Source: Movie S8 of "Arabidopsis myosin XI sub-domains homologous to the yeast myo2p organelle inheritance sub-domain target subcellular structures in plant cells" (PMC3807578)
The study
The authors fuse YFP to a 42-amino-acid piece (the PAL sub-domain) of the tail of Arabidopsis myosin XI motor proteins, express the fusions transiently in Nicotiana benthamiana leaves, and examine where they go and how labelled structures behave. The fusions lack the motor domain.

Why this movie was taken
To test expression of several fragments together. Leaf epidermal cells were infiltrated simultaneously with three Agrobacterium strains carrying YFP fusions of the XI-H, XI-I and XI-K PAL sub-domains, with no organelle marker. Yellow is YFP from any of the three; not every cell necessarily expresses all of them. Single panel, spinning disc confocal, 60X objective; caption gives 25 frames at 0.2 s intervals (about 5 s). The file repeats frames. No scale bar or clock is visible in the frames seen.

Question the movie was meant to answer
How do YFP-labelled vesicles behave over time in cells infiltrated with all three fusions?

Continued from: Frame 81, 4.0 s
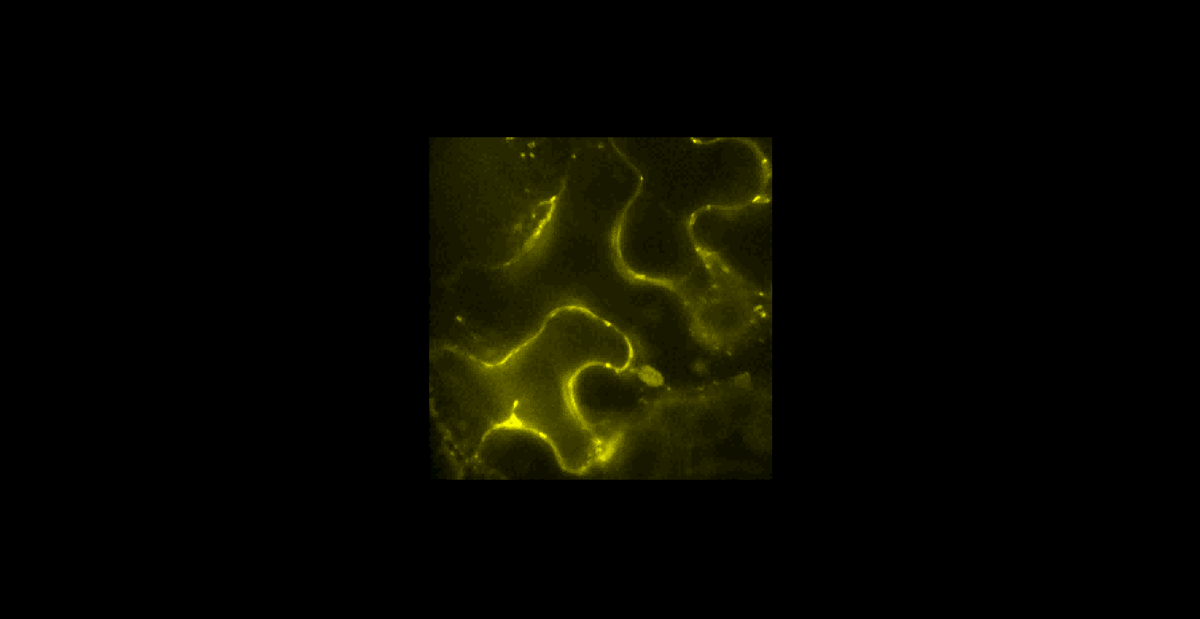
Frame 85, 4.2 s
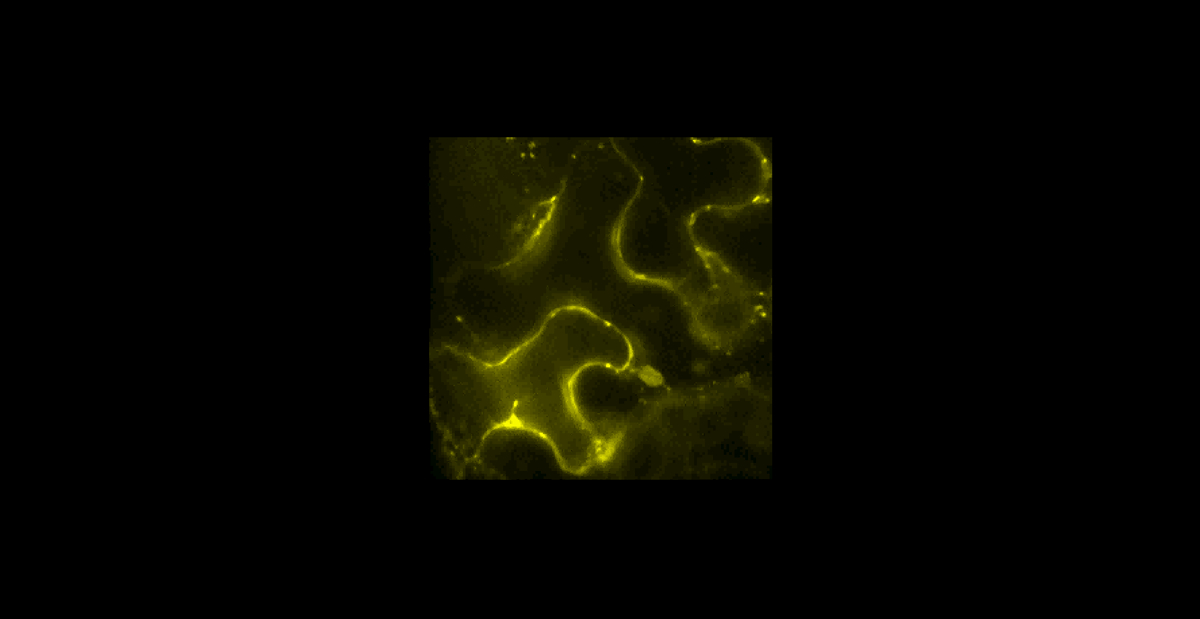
The cells again show no directed transport, and their labelled bodies hold through this fifth of a second. In the cell with the broad pocket, the puncta along the curved cortex, the small cluster and the isolated punctum that had moved beside it all keep their positions. The punctum on the arm of the forked cytoplasm shows no step that stands out from noise, but it now sits more than one of its own widths nearer the cortex than at the start, so it has been creeping slowly.

The upper cell's arm, punctum and band still enclose the same dark gap beside the crescent as they did at the start, so this part of the cytoplasm is a lasting arrangement. Only the finest strands across it come and go. The lobed cell's wedge, strand and bead are essentially unchanged. Stillness in several neighbouring cells fits anchoring or weak motor drive, but it could also reflect the normal state of these bodies. Without an untransformed or single-fusion control, the movie cannot assign it to the three tail fragments.

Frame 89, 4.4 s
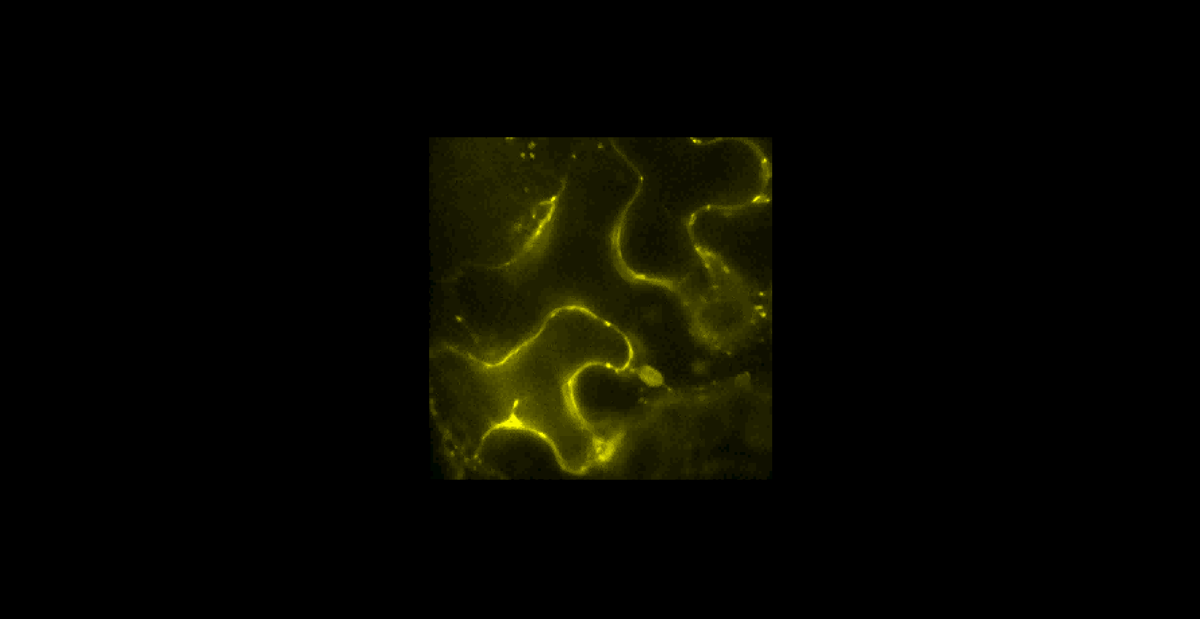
The cells keep nearly everything in place over this fifth of a second: the large puncta on the lobed cell's cortex, the bead on its strand and the bright clusters in neighbouring cells do not move. A population that stays put for so long is more likely anchored or weakly driven than caught in brief pauses, although without a control this could be its normal behaviour.

Thin cytoplasm changes only subtly. In the upper cell, a faint streak of label now runs from the punctum beside the crescent toward the short upper arm, closing the inner side of the dark gap a little more clearly than before. It may be a thin strand of cytoplasm entering the section, or slightly better focus. In the other cell, the broad pocket keeps its rounded dark centre, perhaps a lobe of vacuole or an unlabelled organelle, as it has throughout. Near the place where the body that ran along the lobed cell's cortex had stopped, a faint labelled body remains visible but does not move clearly in this interval.

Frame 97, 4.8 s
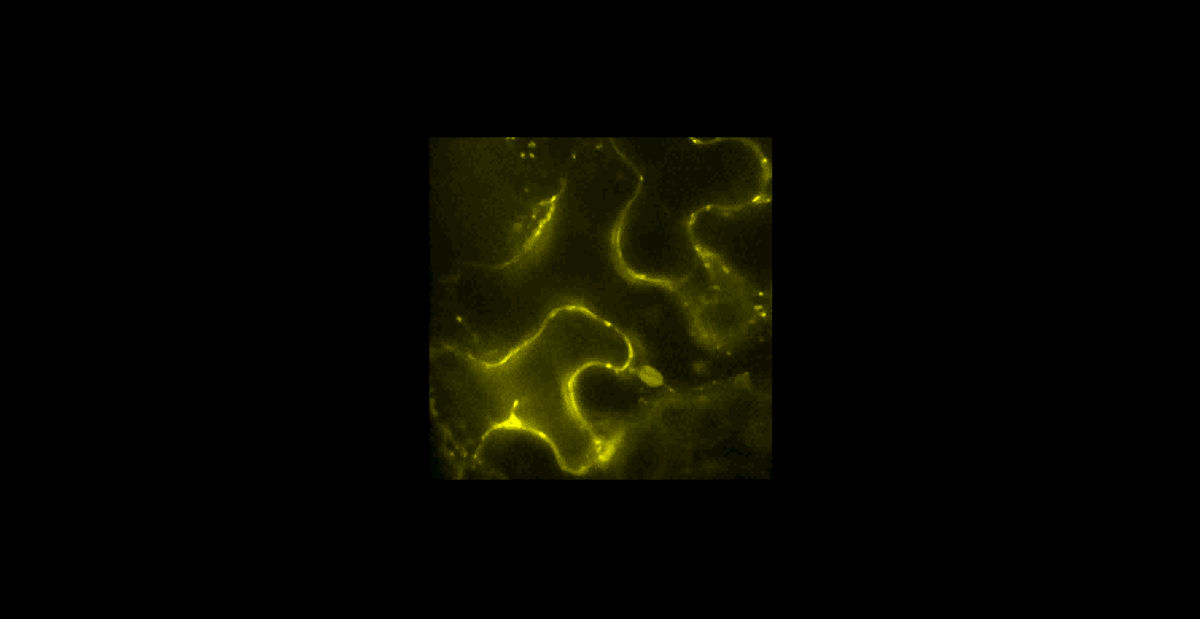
The cells finish with most labelled bodies anchored and a few still shifting. Beyond the lobed cell's wedge, a faint body near the stopping place of the first run moves away from the cortical layer, trailing a fine strand at 4.6 s and lying more than one of its own widths away by 4.8 s. If it is the same body throughout, this is another short movement, probably by a native motor or flowing cytoplasm; its low contrast leaves some doubt. The bright punctum on the cortical layer beside it stays fixed.

In the upper cell, a fine bridge joins the crescent's punctum to its band at 4.6 s and is gone by 4.8 s, as at 1.2 s, so thin strands come and go across a gap whose main borders last. Focus may contribute.

The bead remains at its strand's tip, and the large cortical puncta and neighbouring clusters keep their places. Over 4.8 s, most bright bodies stayed put, yet the fast early run along the lobed cell's cortex and the short slide beside the cluster show that transport persists. Without a control, the movie cannot show whether the three tail fragments weakened it.

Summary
In leaf epidermal cells, myosin XI motors normally haul organelles along actin and drive streaming through the thin cytoplasm between vacuole and wall. The YFP fusions carry only tail pieces, so labelled bodies move only with help from native motors, flow or diffusion.

From 0 to 4.8 s, the fusions occupied diffuse cytoplasm and discrete bodies. Most bright bodies stayed put; about two thirds of the spots that could be followed throughout ended within half their own width of the start, including the lobed cell's bead on its strand. A few moved. A bright punctum ran along the lobed cell's cortex, beyond the wedge, from 0 to 0.6 s, covering three to four of its own widths, then dimmed and stopped. In the cell with the broad pocket, an isolated punctum beside the cluster slid about two widths, mostly between 2.3 and 3.4 s, and then held. A punctum on that cell's forked cytoplasm crept toward the cortex. Others only appeared or faded: one body on the lobed cell's wall was distinct by 2.7 s and gone by 3.8 s, and one cortical punctum near the pocket faded between 1.1 and 2.6 s. The upper cell's crescent kept its main layout, with fine bridges coming and going.

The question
The movie answers partly. In cells infiltrated with all three fusions, most labelled bodies stayed put for about 5 s, and a minority moved in short runs or steps, crept, faded or appeared. The run at 0 to 0.6 s and the slide ending at 3.4 s, both beside stationary bodies, show that transport persists in these cells.

It does not show whether the fragments slowed the rest. In other work, many organelles in *N. benthamiana* leaf cells are nearly immotile at any moment, and overexpressing a myosin XI-K cargo-binding tail lowers mean speeds (PMC4591342), whereas bodies labelled by longer YFP tails still moved (PMC1802837). There is no control here, and one YFP colour cannot reveal which fusions a cell expresses. Without a marker, the bodies cannot be identified as vesicles. Five seconds in one thin section would also miss long pauses and movement in depth.

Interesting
1. One punctum runs along the cortex in nearly equal steps (0.0 to 0.6 s), and another slides beside a fixed cluster and stops (2.3 to 3.4 s). Bodies may differ in tethering or motor access. Sure that both moved; unsure whether a motor or streaming carried them. Track longer image stacks with and without actin disruption.

2. A diffusely labelled oval body beside the lobed cell keeps its shape and position. It could be a nucleus. In other work, Arabidopsis myosin XI-I is recruited to the nuclear envelope (PMC4765795), and its longer tail fusion collects at the nucleus (PMC4033215). Here the label fills the body evenly, without a bright rim, so it gives no sign of envelope binding, and a cytoplasmic pocket could look similar. Test with a DNA stain and each fusion alone.

3. Fine bridges cross the gap beside the crescent for a fraction of a second (clearest at 1.2 and 4.6 s) while the band, arm and punctum around it last. Thin strands may be moving between vacuole lobes or plastids. Fairly sure the bridges change, less sure focus plays no part. Co-image tonoplast, chlorophyll and actin in fast stacks.

